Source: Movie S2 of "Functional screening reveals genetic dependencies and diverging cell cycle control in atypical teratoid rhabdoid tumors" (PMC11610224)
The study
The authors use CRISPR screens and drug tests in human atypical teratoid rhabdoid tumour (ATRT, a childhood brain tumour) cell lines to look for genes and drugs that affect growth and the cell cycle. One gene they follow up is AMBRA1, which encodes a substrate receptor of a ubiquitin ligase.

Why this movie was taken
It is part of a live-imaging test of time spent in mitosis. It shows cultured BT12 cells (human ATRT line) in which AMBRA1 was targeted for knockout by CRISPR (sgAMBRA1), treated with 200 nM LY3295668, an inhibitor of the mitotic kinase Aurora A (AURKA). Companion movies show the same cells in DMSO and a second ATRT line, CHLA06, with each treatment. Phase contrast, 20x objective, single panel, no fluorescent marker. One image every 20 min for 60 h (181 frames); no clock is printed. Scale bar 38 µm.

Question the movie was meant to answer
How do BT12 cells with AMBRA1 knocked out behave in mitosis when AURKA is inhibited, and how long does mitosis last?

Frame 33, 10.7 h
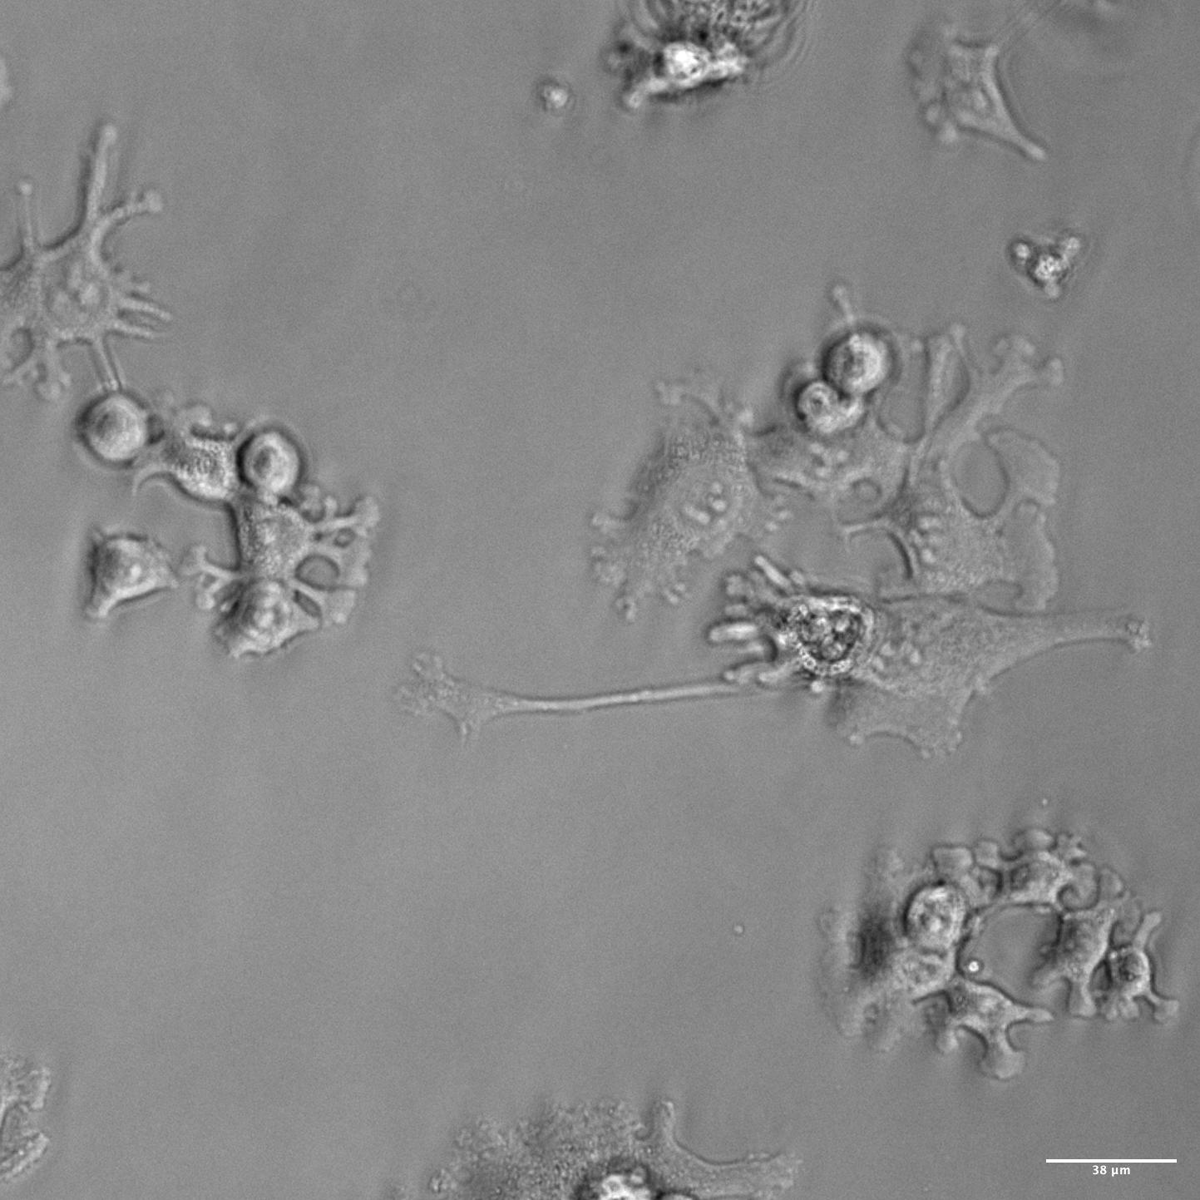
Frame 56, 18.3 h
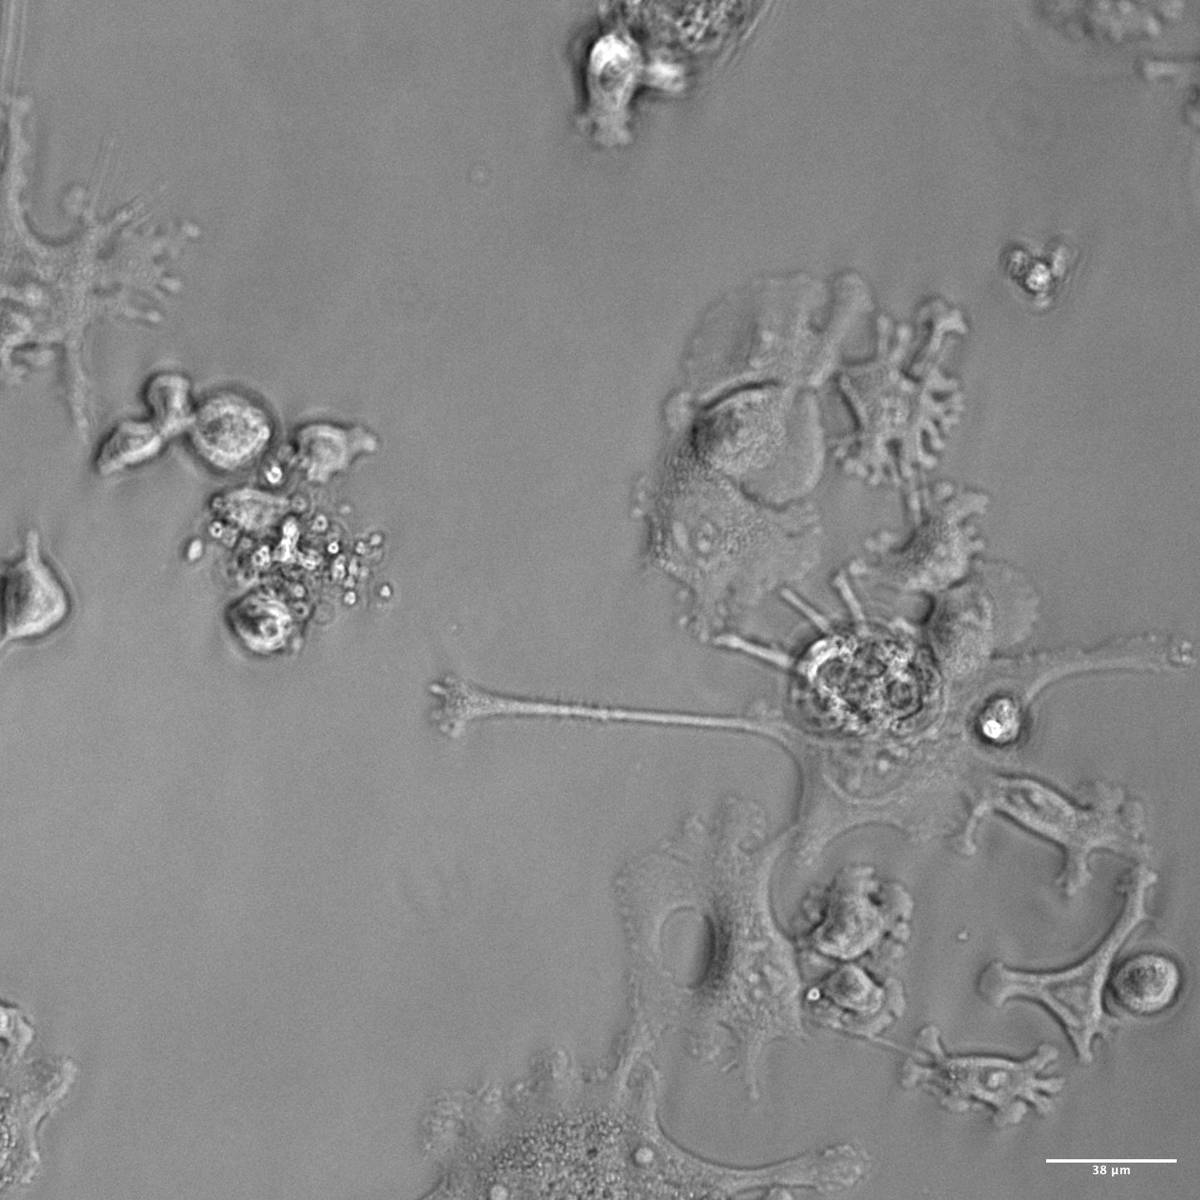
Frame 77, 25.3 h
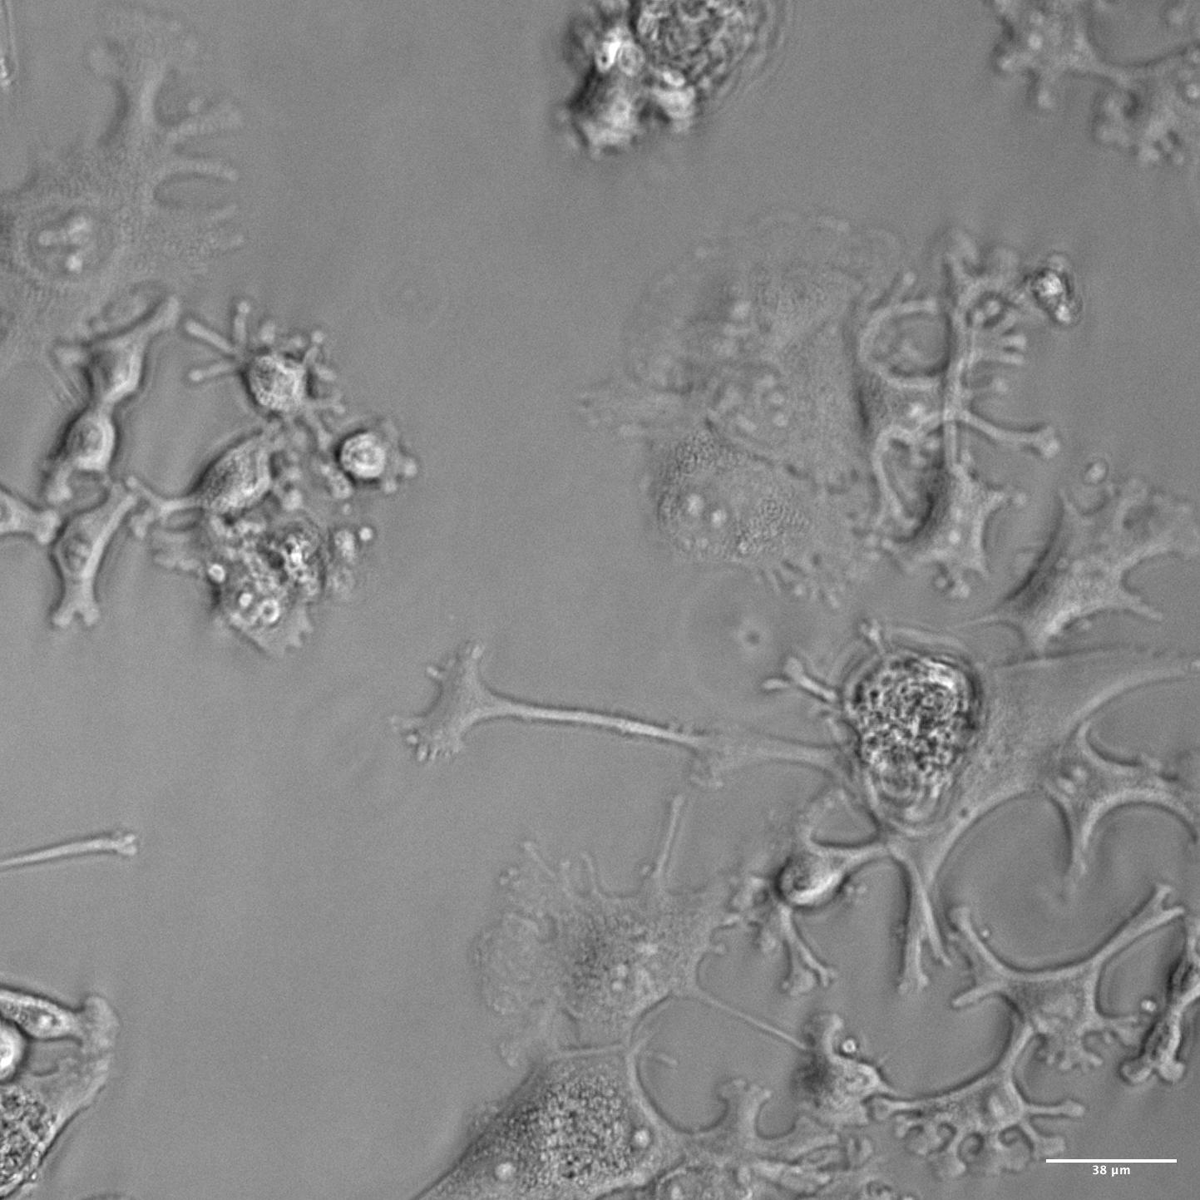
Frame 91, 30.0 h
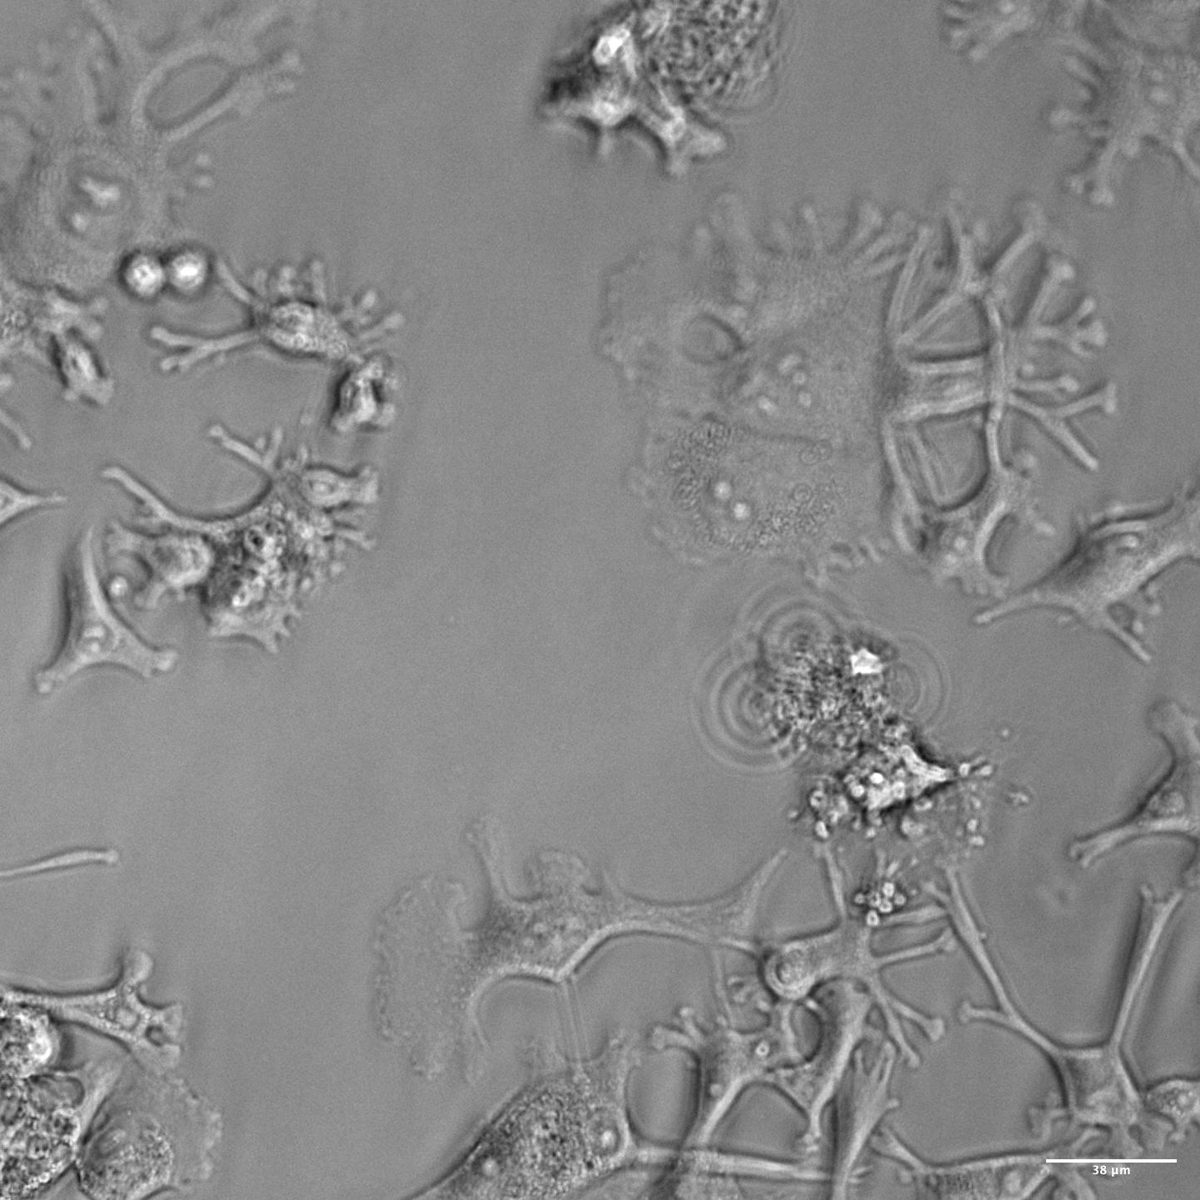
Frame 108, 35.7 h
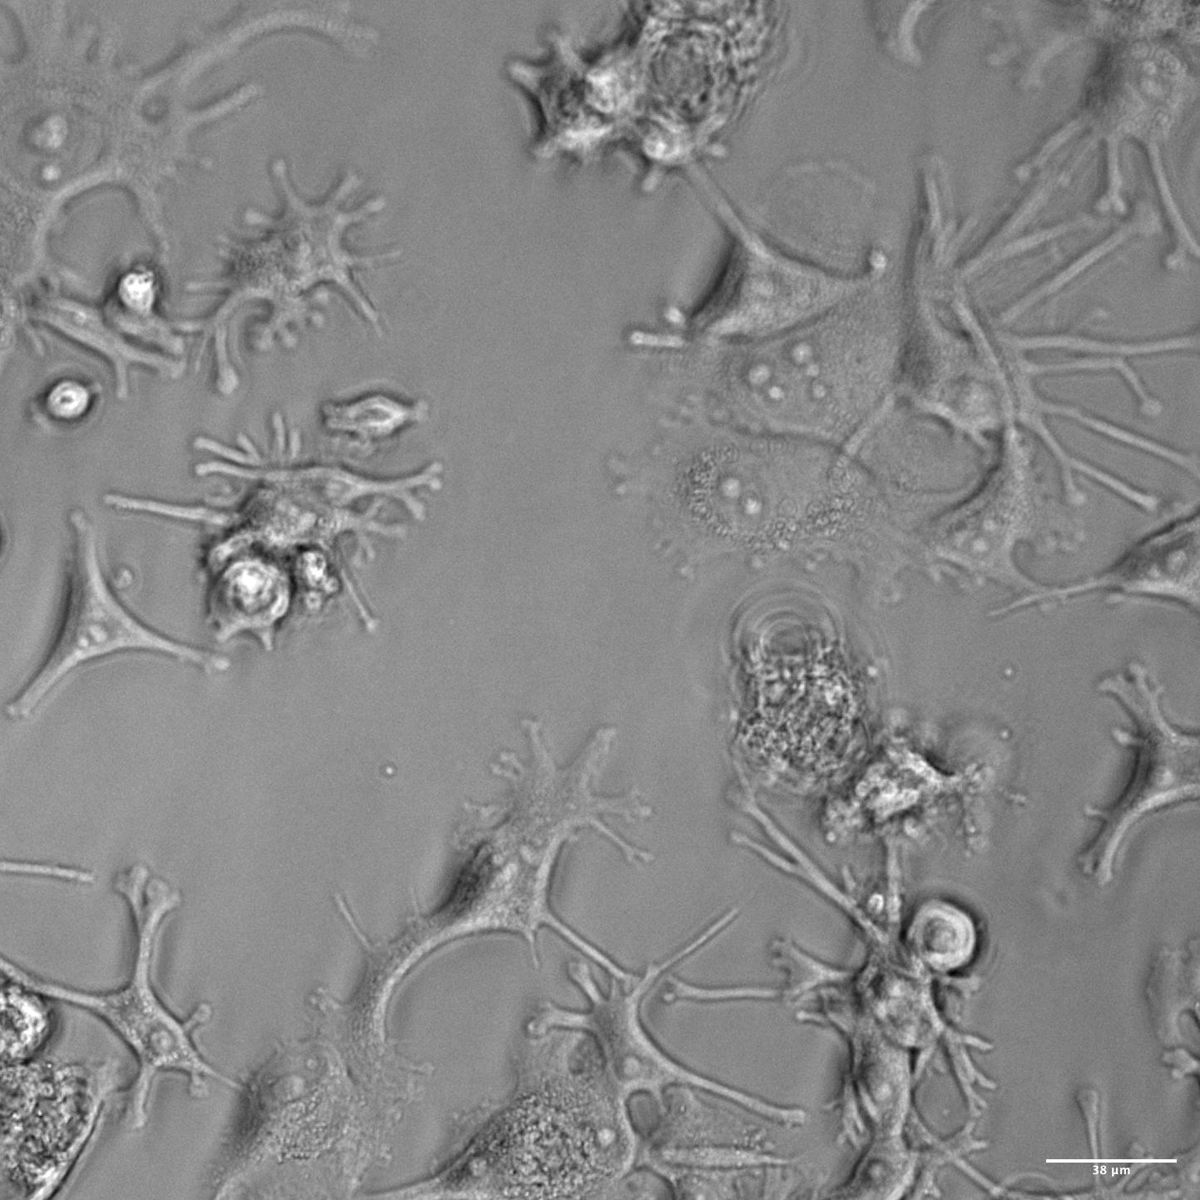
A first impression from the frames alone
Division stays quick and complete through about 60 h of Aurora A inhibition. Seen: about twenty cells go from rounding to two bodies in roughly 0.7-2 h, from 5.3 h to 59.3 h, with no build-up of round cells over time. Known: Aurora A supports centrosome maturation and bipolar spindle assembly, and its inhibition often delays mitosis. Inference: these cells may tolerate Aurora A loss, build spindles by a redundant route, satisfy or weaken the checkpoint early, or be only partly inhibited at this dose. A fast exit is not proof of correct segregation.

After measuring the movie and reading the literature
Most divisions stay quick; some fail
In one movie of brain tumour cells given an Aurora A blocker, 21 of 29 followed cells split cleanly, usually about an hour after rounding up, while 8 failed, died or split unevenly; whether the drug changed either number could not be tested.

First, what is missing. The claim that cells divide normally despite loss of Aurora A needs a DMSO comparison, control-guide cells, proof that the kinase was inhibited, and labelled chromosomes. None was available: the DMSO field is clumped and was seen only for frames 1-96, the CHLA06 movies could not be viewed, and automatic detection failed on known cells. The cause is therefore untested.

What is seen is mixed. Aurora A helps build a bipolar spindle, and its inhibition usually makes cells linger, rounded, in mitosis. In this one movie, 21 of 29 followed roundings (72%, CI 54-85%) ended in two clean bodies, with a median of 1.0 h from rounding to splitting (range 0.5-2.3 h) and no slowing over 60 h (rho -0.34, p 0.14). That part of the first reader's observation stands.

'Complete' does not. Eight of 29 (28%, CI 15-46%) ended otherwise: three re-spread as one large cell, one burst, three gave ragged or unequal products, and one pair became a single compact body, which might be stacking. Three of 29 stayed rounded for more than 2 h, two of them among the failures; the median over all 29 is still 1.0 h. A round cell also sits at one division site for about the last 18 h. Scoring was unblinded, and the single-body cases are called mitotic from shape alone.

The source paper measures this very condition. Fig. 8B plots mitosis duration for BT12 with the drug, 50 cells per condition by the Methods, but I obtained only the legend after three requests. Its text names BT12 an AMBRA1 non-responder and reports AMBRA1-dependent prolongation only in responders. That fits quick division here, but it compares genotypes and does not show that the drug leaves BT12 undelayed.

Literature offers both readings. Cells with two centrosomes can regain bipolarity and divide without Aurora A activity, after some delay. In U2OS, MLN8237 stretches mitosis to about 300 min and yields blebbing, re-adhesion as one cell and multipolar division. The failures here look alike; the timing does not.

I favour tolerance in a non-responder line with a failing minority (about 45%), with partial inhibition close behind (about 35%). What remains beyond the paper is a small, uncontrolled tally of outcomes, a pointer to score outcome beside duration and to stain phospho-T288. Interest is low.

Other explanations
1. Partial or lost inhibition in BT12 (about 35%). For: about 1 h is far below the reported delays; no target check found; Methods describe treatment then 60 h imaging, with no re-dosing mentioned. Against: 8 of 29 endings are abnormal, though these may be baseline; 300 nM of the same drug acted in some Merkel lines.
2. Weak checkpoint, early exit (about 10%). For: Aurora A inactivation is reported to compromise the checkpoint (PMC13042919, abstract only); three of 29 exit as one cell. Against: 21 of 29 split in two.
3. Abnormal endings are BT12 baseline or loss of AMBRA1, not the drug (about 10% as the full account; fits with 1). For: clumped and vacuolated cells in DMSO too. Against: nothing measured; DMSO failure rate unscored.
4. Scoring bias, under any explanation: long mitoses in clumps are easier to miss. The paper's 50 tracked cells per condition are the better estimate.
5. Movie artefact: largely excluded. No repeated frames; focus shift confined to frames 2-9, before the first scored event.

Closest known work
Nearest: PMC11610224 (source, opened, text and legends only): same cells, drug, dose and measure. Left as new: only an unblinded tally of failed outcomes in one movie, with no control rate.
PMC6422193 (opened): RPE-1 and HCT116; cells with two centrosomes regain bipolarity and divide under Aurora A inhibition, those with extra centrosomes divide catastrophically. Same: mostly two-way division with a failing class. Differs: other cells and drugs, labelled histone, delay reported.
PMC4171625 (opened): U2OS, MLN8237, phase-contrast timing from round-up to two daughters; dose-dependent lengthening, multipolar division, blebbing and no division. Same failure forms; differs in clear delay.
PMC8345130 (opened): LY3295668 strongly active in three of six Merkel lines; same drug and line-to-line variation, no live timing in the passages read.
PMC13042919, PMC3226445 (abstracts only): checkpoint weakening and slippage; spindle pole fragmentation.

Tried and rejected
Automatic round-cell detection in all four movies: no output, then no detections at all, known cells included, then hundreds of objects without ranking known mitoses; no conclusion drawn. Local contrast traces: usable only for isolated cells, flat in both DMSO windows. Viewing CHLA06 with drug and Fig. 8: refused by the picture limit. Trend of failures with time: none found, small numbers. No paper on AMBRA1 loss and Aurora A in division beyond the source was found.

